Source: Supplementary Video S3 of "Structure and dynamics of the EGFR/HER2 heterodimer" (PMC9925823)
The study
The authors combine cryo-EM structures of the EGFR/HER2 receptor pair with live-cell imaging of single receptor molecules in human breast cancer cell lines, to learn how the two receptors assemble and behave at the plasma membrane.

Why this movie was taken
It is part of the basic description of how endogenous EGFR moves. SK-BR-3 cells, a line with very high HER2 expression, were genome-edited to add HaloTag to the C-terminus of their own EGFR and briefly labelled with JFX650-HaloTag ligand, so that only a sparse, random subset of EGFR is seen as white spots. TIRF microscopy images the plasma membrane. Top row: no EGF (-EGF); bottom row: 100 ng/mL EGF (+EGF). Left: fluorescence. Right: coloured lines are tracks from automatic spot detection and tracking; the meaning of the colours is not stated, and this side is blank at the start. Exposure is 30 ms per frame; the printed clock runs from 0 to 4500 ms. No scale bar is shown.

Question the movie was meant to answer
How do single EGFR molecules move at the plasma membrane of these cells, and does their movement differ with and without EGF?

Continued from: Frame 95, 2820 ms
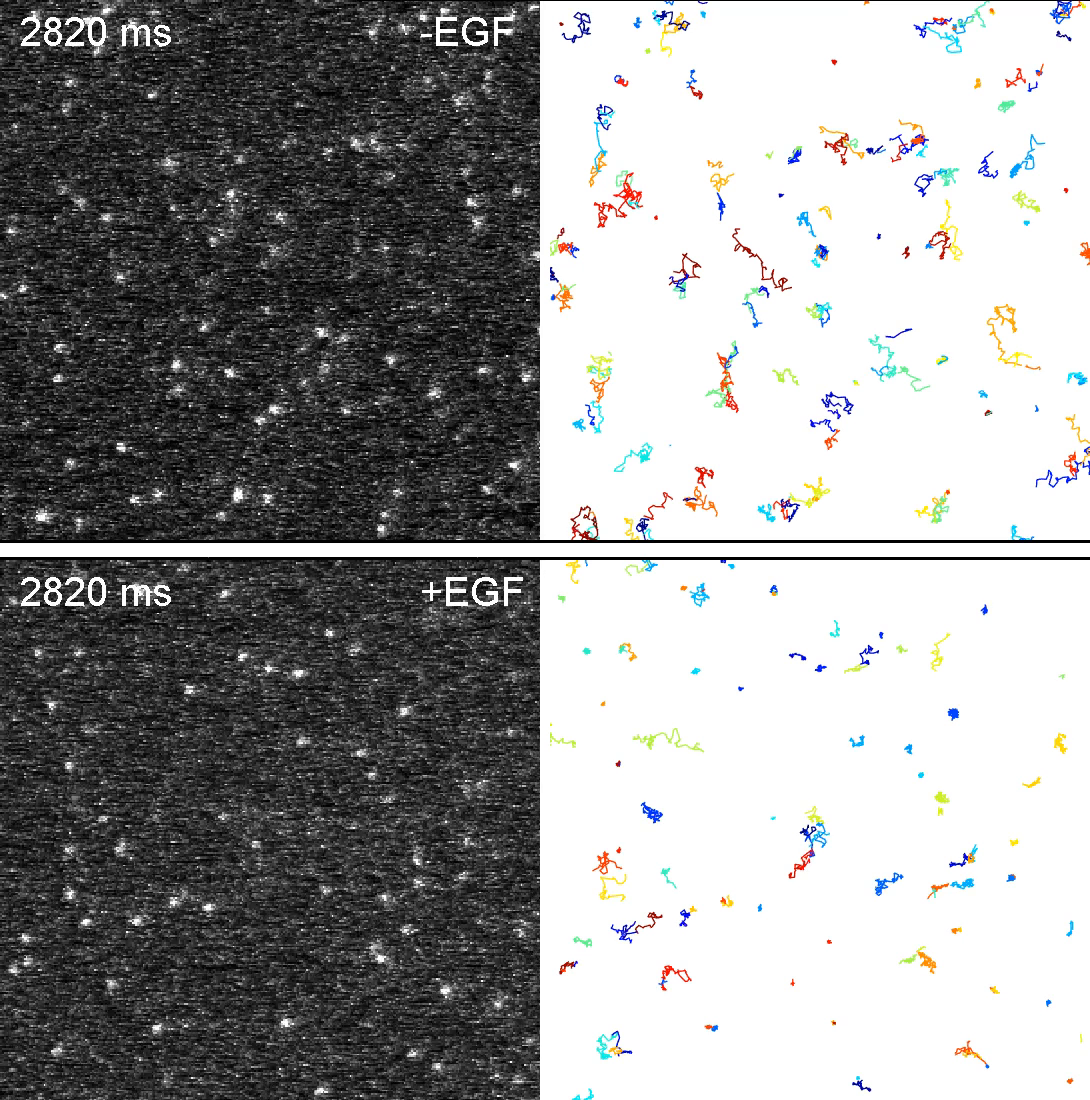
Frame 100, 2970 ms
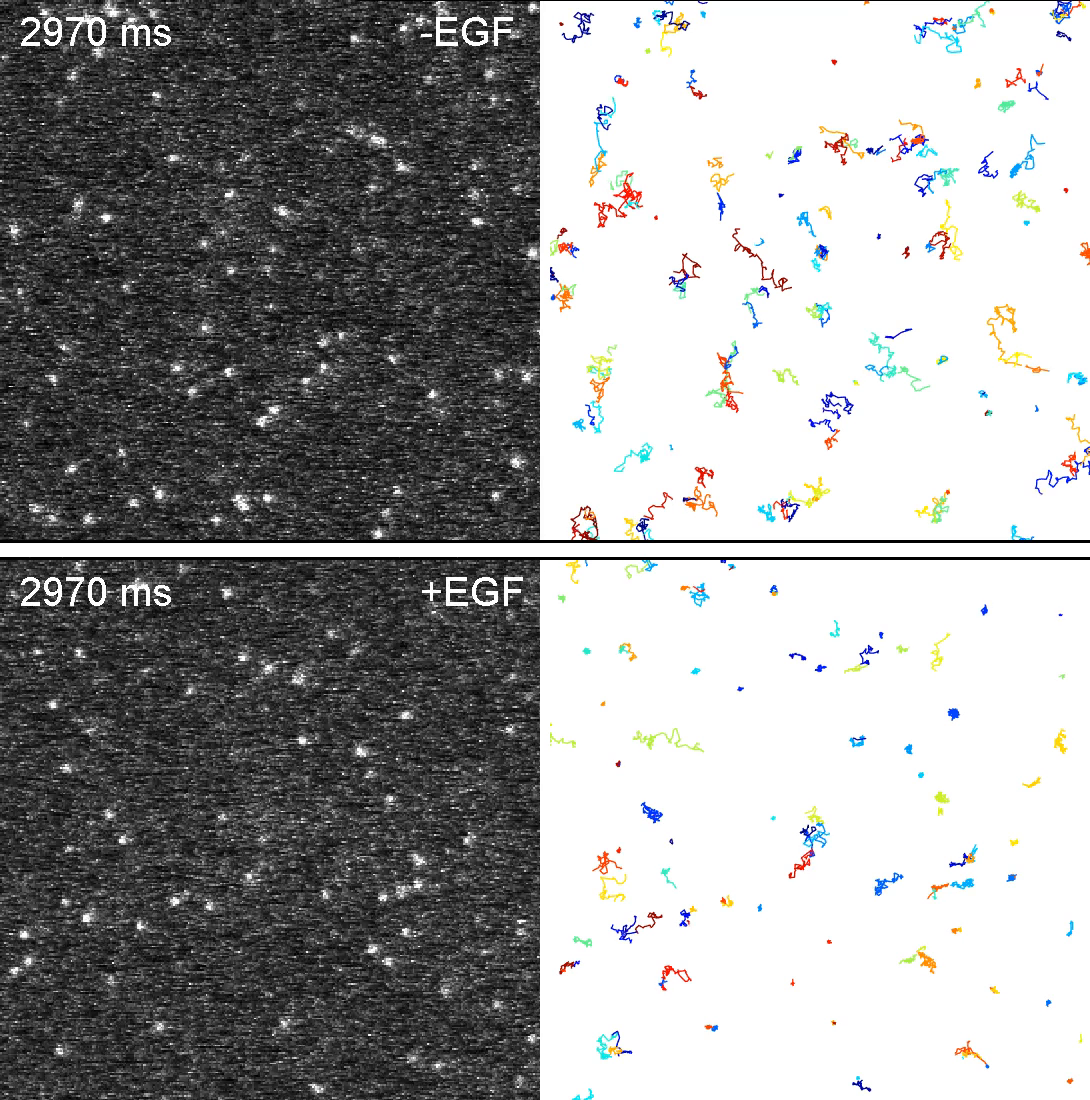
EGFR with EGF keeps shifting within small areas while staying largely held. The loose pair beyond the mid-cell row, nearly joined at 2820 ms, is again two distinct spots at 2970 ms. This repeated opening further weakens the case for a stable dimer between those two labelled receptors. Just above them, a faint signal between two receptors that hardly move becomes clear by about 2910 ms, so the three now form a short chain. The outer two have not gathered together; a dye recovering from blinking or a receptor passing between them explains the chain more simply than assembly. The mid-cell row and most receptors near the top barely move.

Without EGF, the bright signal at the lower left corner spreads into two dimmer spots by about 2940–2970 ms, so it probably held overlapping receptors. Farther along the lower edge, the bright patch beside the long-held neighbour stretches into two lobes from about 2910 ms, while the third receptor near it stays separate; the patch therefore probably contained two overlapping receptors already. Near the upper right, a newly tracked receptor lengthens its path, so free wandering continues.

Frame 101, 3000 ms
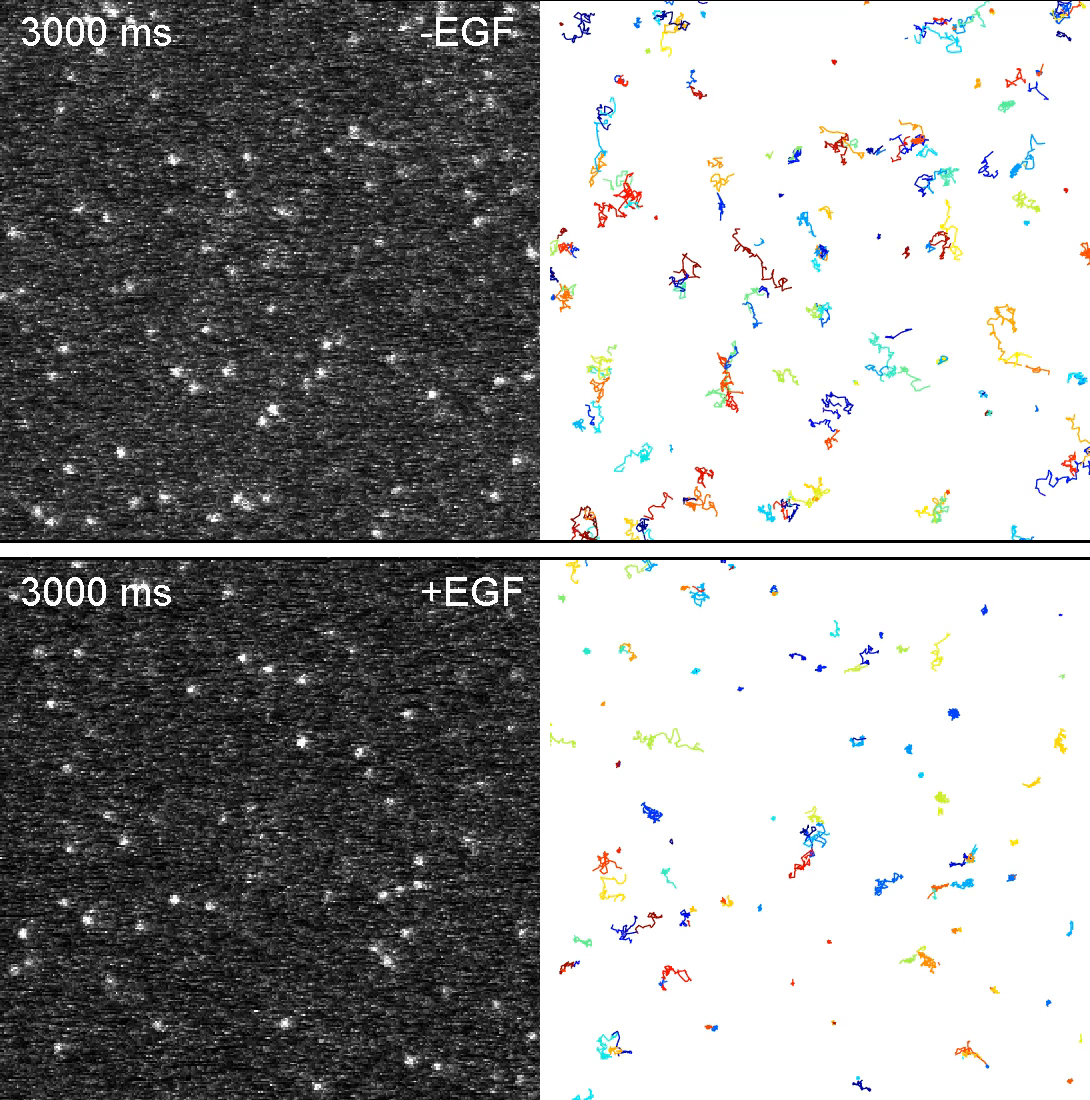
EGFR shows little net displacement in either condition over this single 30 ms step, so the step mostly tests the loose associations seen under EGF. The labelled pair beyond the mid-cell row keeps essentially the spacing it had at 2970 ms, within localization noise. It therefore neither collapses into one complex nor drifts apart, as expected for two receptors in one small area. Just above, the short chain persists with nearly the same spacing, although one frame cannot separate tethering from slow diffusion or simple neighbours.

Near the cell centre, a more mobile receptor under EGF loses most of its signal. A JFX650 flicker or a step blurred across the exposure could explain so sudden a change, and it is no evidence of endocytosis.

Without EGF, several lower mid-cell neighbours keep their spacing, and tracks barely lengthen. Even mobile receptors cover little membrane in 30 ms, so this pause does not mean they have been captured.

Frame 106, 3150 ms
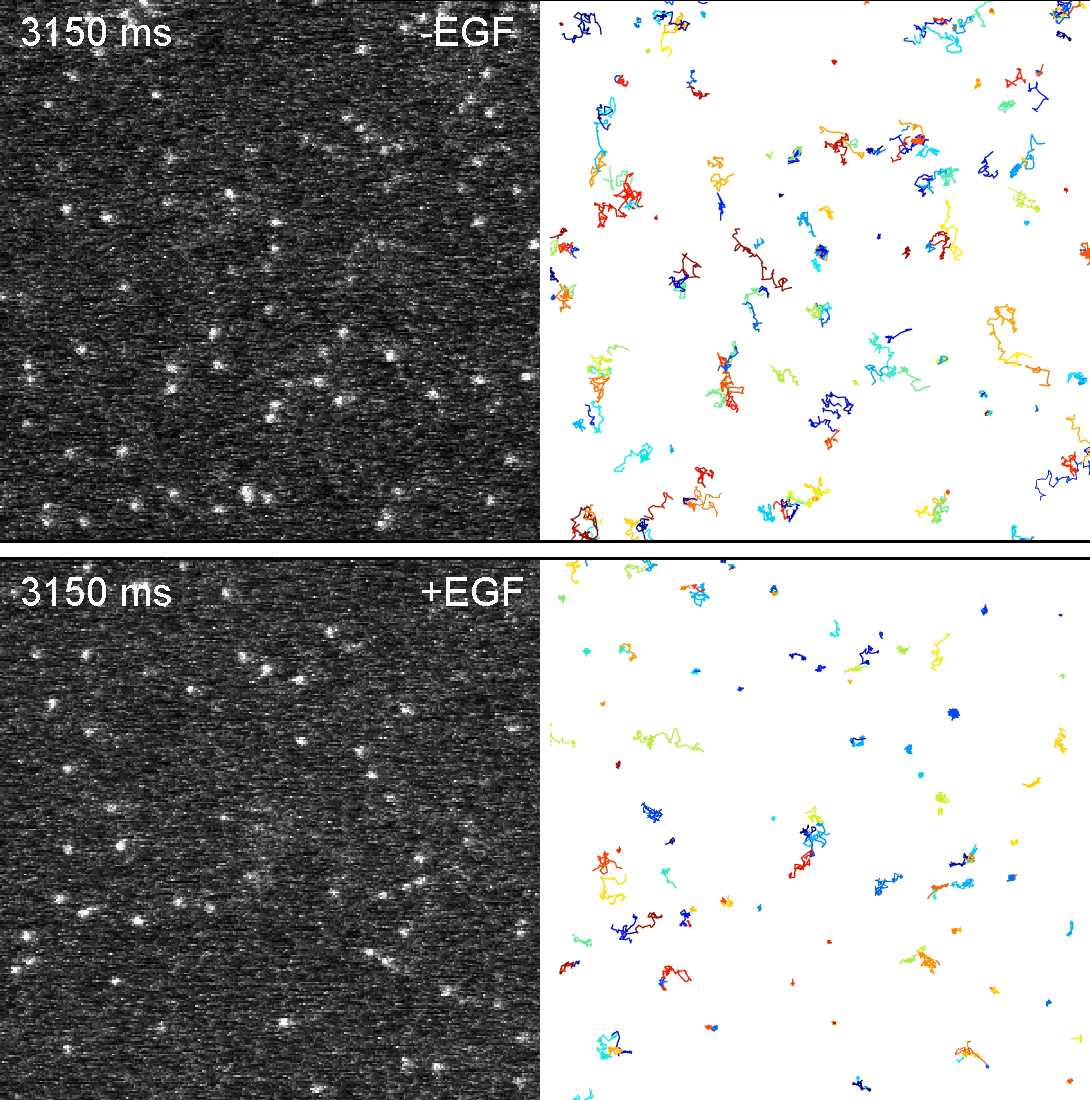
EGFR without EGF shows two kinds of close company. Left of mid-cell, one pair swings around, turning its axis by roughly 50 degrees, while the gap changes little: it is widest at about 3060 ms, narrowest at about 3120 ms, and the two never blend. Two independently diffusing receptors in a shared small area could do this, and the steady separation argues against a tight dimer. Nearer the centre, another pair stays adjacent for all 150 ms, nearly blending at 3120 ms before becoming just resolvable. Transient binding or a common cortical compartment could keep these two together, although slow diffusion remains possible. Elsewhere, a few tracks lengthen, including one near the left side.

With EGF, tracks hardly grow. In the short chain, the outer two receptors keep their places while the middle one shifts slightly toward one of them. The loose pair below it keeps a constant gap and both receptors stay bright, so it is two separate receptors staying close, rather than a compact complex. Near the top, receptors keep their places with only brief dips in brightness, as JFX650 fluctuation would give.

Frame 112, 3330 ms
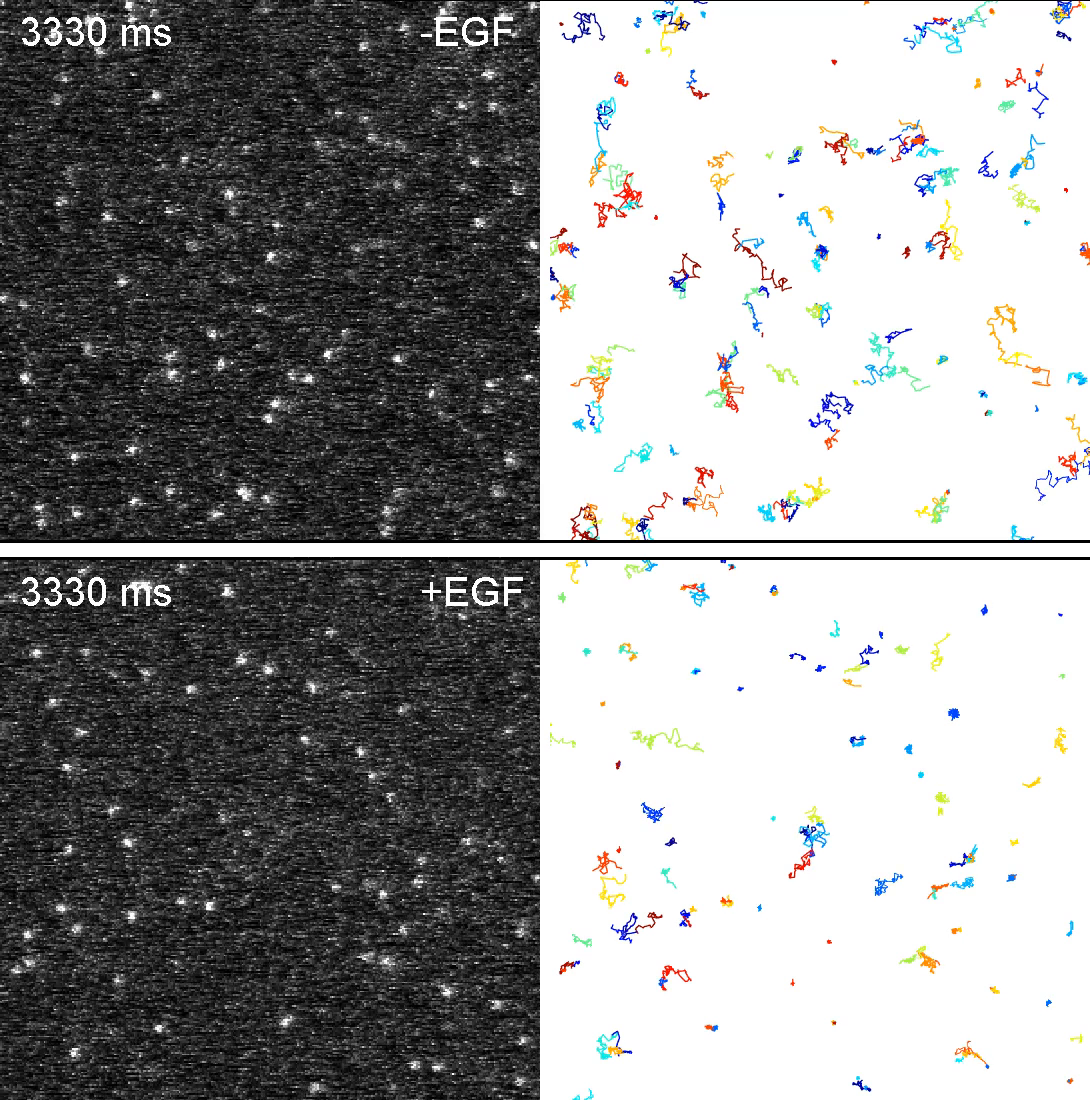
EGFR with EGF can leave a held position in a short step while its neighbours stay put. Near the top of this cell, one receptor keeps its place until about 3240 ms, then shifts away from two close, nearly stationary receptors by 3330 ms, and its short track lengthens with it. Release from a local anchor or a hop between small compartments could explain this; uniform membrane drift could not. The mid-cell row again barely moves. Beyond it, the middle member of the short chain fades by about 3240 ms and is gone by 3330 ms, while the two outer receptors remain where they were. The chain was therefore probably two held receptors with a third that blinked off, bleached or moved away, not one three-receptor site.

Without EGF, the close pair near the centre nearly blends again at about 3240–3270 ms and is two spots by 3330 ms. Its persistence favours a shared compartment or repeated fleeting contact over a tight dimer. The pair left of mid-cell also stays adjacent without merging, while a newly tracked receptor above mid-cell makes a short run, so mobility remains mixed.

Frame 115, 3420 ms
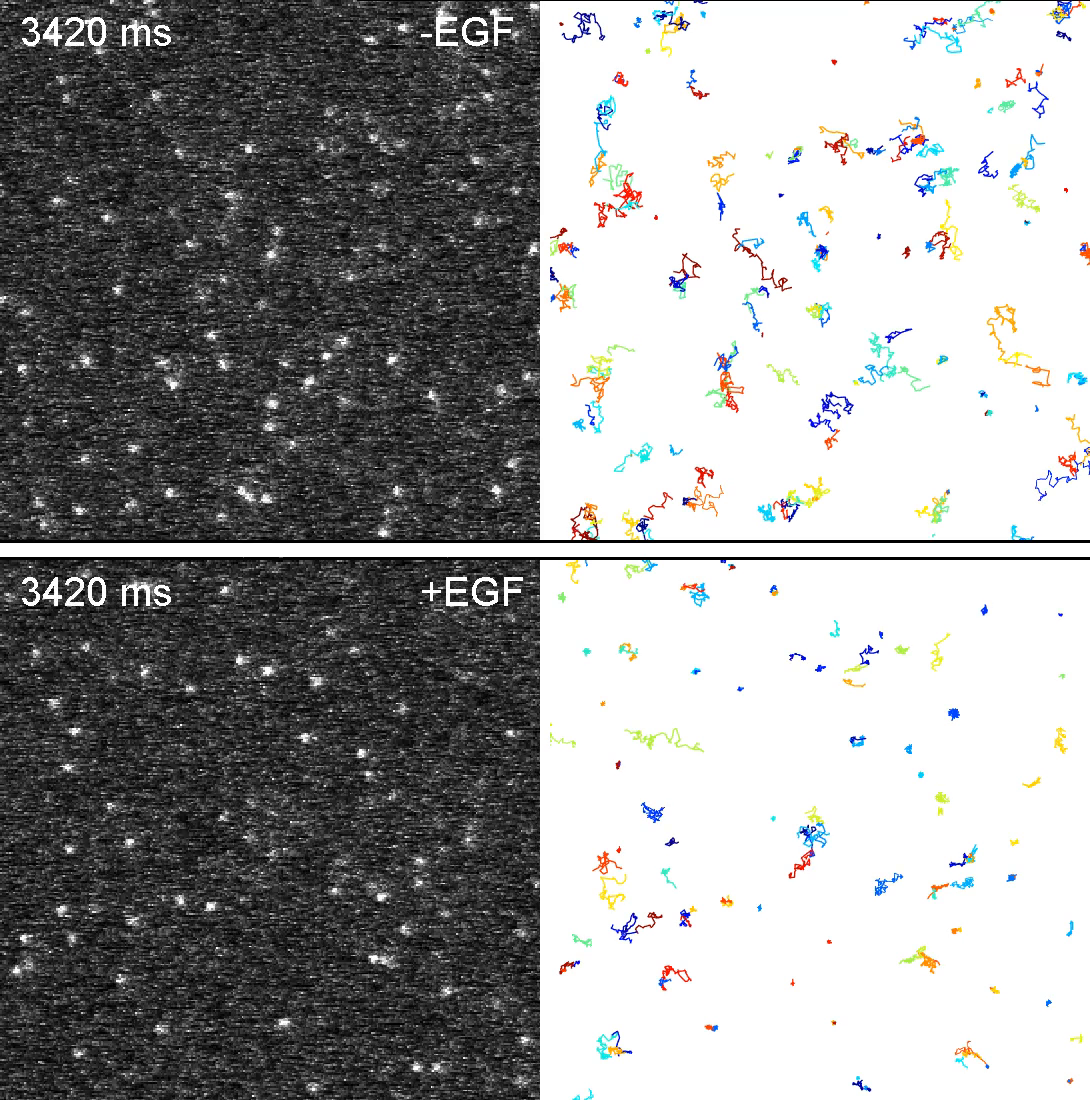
EGFR without EGF slips out of close company by small steps rather than one clean break. The pair near the centre, nearly blended around 3240–3270 ms, widens its gap between 3360 and 3420 ms. A tight dimer of these two labelled receptors now looks less likely, though either may still have an unlabelled partner. The pair left of mid-cell draws closest at about 3390 ms without fully merging, then one member dims, probably by JFX650 fluctuation. At the lower edge, the bright patch beside a long-held neighbour stretches into two adjoining lobes again, supporting overlapping receptors there.

With EGF, the receptor that left its held position near the top has moved slightly farther from its two stationary neighbours, so its shift was not momentary jitter. Higher on the left side, a wandering receptor advances again, its signal at the tip of its long path. Most others, including clear members of the mid-cell row, barely move, so a mobile minority persists beside confined EGFR.

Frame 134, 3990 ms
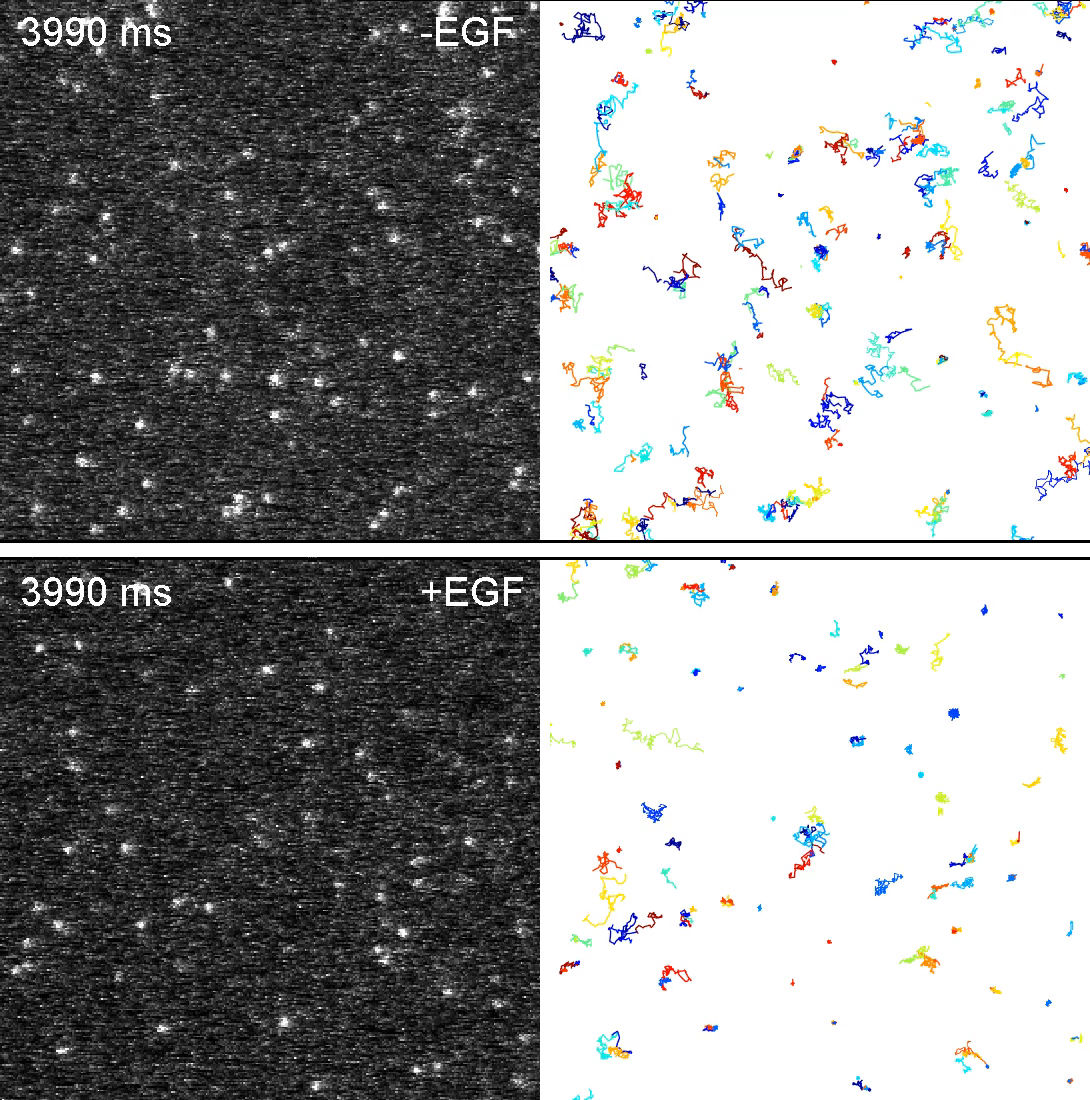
EGFR without EGF keeps parting and re-meeting, while confined EGFR with EGF mostly stays held. Without EGF, the pair that had opened at 3420 ms keeps a nearly constant gap until about 3570 ms, then widens steadily to 3900 ms. The upper receptor moves most, and its track lengthens with it, so any association between these two was temporary. Above them, a mobile receptor that had wandered away from a compactly moving neighbour swings back between about 3810 and 3990 ms, halving the gap without merging. One receptor exploring freely beside a confined one explains this without binding. Several other receptors make fresh runs.

With EGF, two mid-cell row members and several receptors near the top barely move over 570 ms. The receptor that hopped earlier does not settle: it wanders about two spot widths and partly returns. Its former neighbour closes on the remaining held receptor until their signals nearly blend at about 3930 ms, then is no longer seen at 3990 ms. The held signal grows only slightly, so bleaching or blinking is likelier than lasting overlap; endocytosis is not shown. At the left, a wandering receptor reaches new membrane, its signal following its track.

